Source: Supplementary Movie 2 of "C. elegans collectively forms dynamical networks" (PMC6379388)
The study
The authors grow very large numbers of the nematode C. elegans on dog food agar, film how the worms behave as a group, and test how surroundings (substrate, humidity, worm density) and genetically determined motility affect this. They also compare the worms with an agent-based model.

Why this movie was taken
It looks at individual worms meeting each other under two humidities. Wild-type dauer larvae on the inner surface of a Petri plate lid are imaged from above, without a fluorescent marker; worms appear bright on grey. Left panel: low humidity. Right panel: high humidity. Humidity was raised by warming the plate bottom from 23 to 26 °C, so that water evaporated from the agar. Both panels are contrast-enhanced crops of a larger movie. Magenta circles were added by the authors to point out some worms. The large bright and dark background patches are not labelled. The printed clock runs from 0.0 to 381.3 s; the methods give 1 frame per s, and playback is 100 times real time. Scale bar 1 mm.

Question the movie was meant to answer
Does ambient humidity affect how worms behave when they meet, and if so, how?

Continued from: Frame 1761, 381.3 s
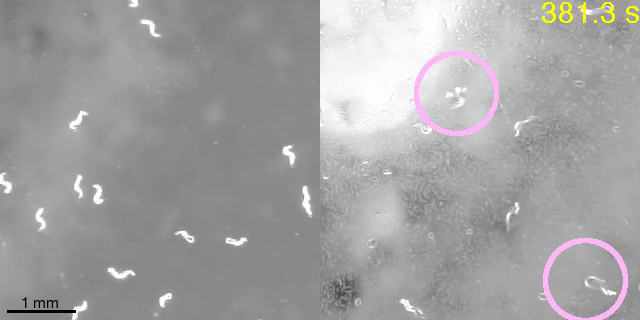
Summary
Dauer larvae crawl by alternating dorsal and ventral muscle contractions against the lid, probably gripping through a thin water film. On contact, these films can merge, so capillary attraction competes with the muscles pulling the larvae apart; liquid-film adhesion between worms has been proposed before (PMC6522220).

At low humidity, crawlers usually separate within seconds (57.8–67.6 s; 337.2–339.8 s). Longer contacts involved still larvae: a branched pair until about 152–157 s, and a tangle from about 97 to 232 s. The larvae grew quiet until about 164 s, then became almost uniformly active after about 237 s and met in passing clusters (293.6–306.0 s).

At high humidity, entangled forms kept bending but gained little ground. One pair parted after roughly 52 s, another after about 17 s. A pair that joined beside the bright patch at about 116 s was never seen to part by 381.3 s, and a lower form, probably a pair, held from about 169 to 328 s. Visitors crossed resident forms (72–75 s; 328–333 s; 343.7–348.2 s), and lone larvae edged by water crawled at about 0.09–0.17 mm/s, so humidity did not stop locomotion.

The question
Partly. High humidity is associated with longer contacts between active larvae, which slide, fold and twist around each other almost in place. At low humidity, moving larvae touch, briefly align or overlap, and crawl apart. The dry sequence at 57.8–67.6 s and the wet pairs at 28–79.9 s and from 116 s show this best. The ranges overlap, since wet visitors escape and still dry larvae stay joined. Stronger capillary hold fits but is not measured. The low-humidity panel also changes: its larvae's bright edges widen from about 30 to over 70 µm, probably as water collects, yet contacts stay brief. There is one field per condition, the authors chose the circled cases, and warming accompanies humidity.

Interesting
First, dry larvae woke as their edges widened. A crawler touched a still tangle at about 221.6 s and it reshaped and dispersed, so touch may rouse neighbours, but larvae elsewhere woke too. Moisture or warmth could be the cause; worms can sense humidity (PMC12665682). I am confident of the shift, not of its cause. Compare isolated and grouped larvae, steady and rising humidity, and touch-insensitive *mec-4* mutants.

Second, wet larvae often look like two parallel strands. These bodies are one larva long (about 0.4–0.5 mm), crawl head-first as a unit and can lie still for minutes, so they are probably single larvae outlined by their meniscus, not pairs or hairpins. Confidence is fairly high; film labelled larvae at higher magnification.

Third, the circled forms stayed near their sites while visitors passed through. Water pockets or body alignment might hold them, or the residents might be turning persistently. The staying is clear; the cause is not. Fine surface texture, probably condensation, increases from 0.0 to 265.7 s, so map film thickness and vary humidity at constant temperature, including paralysed larvae.

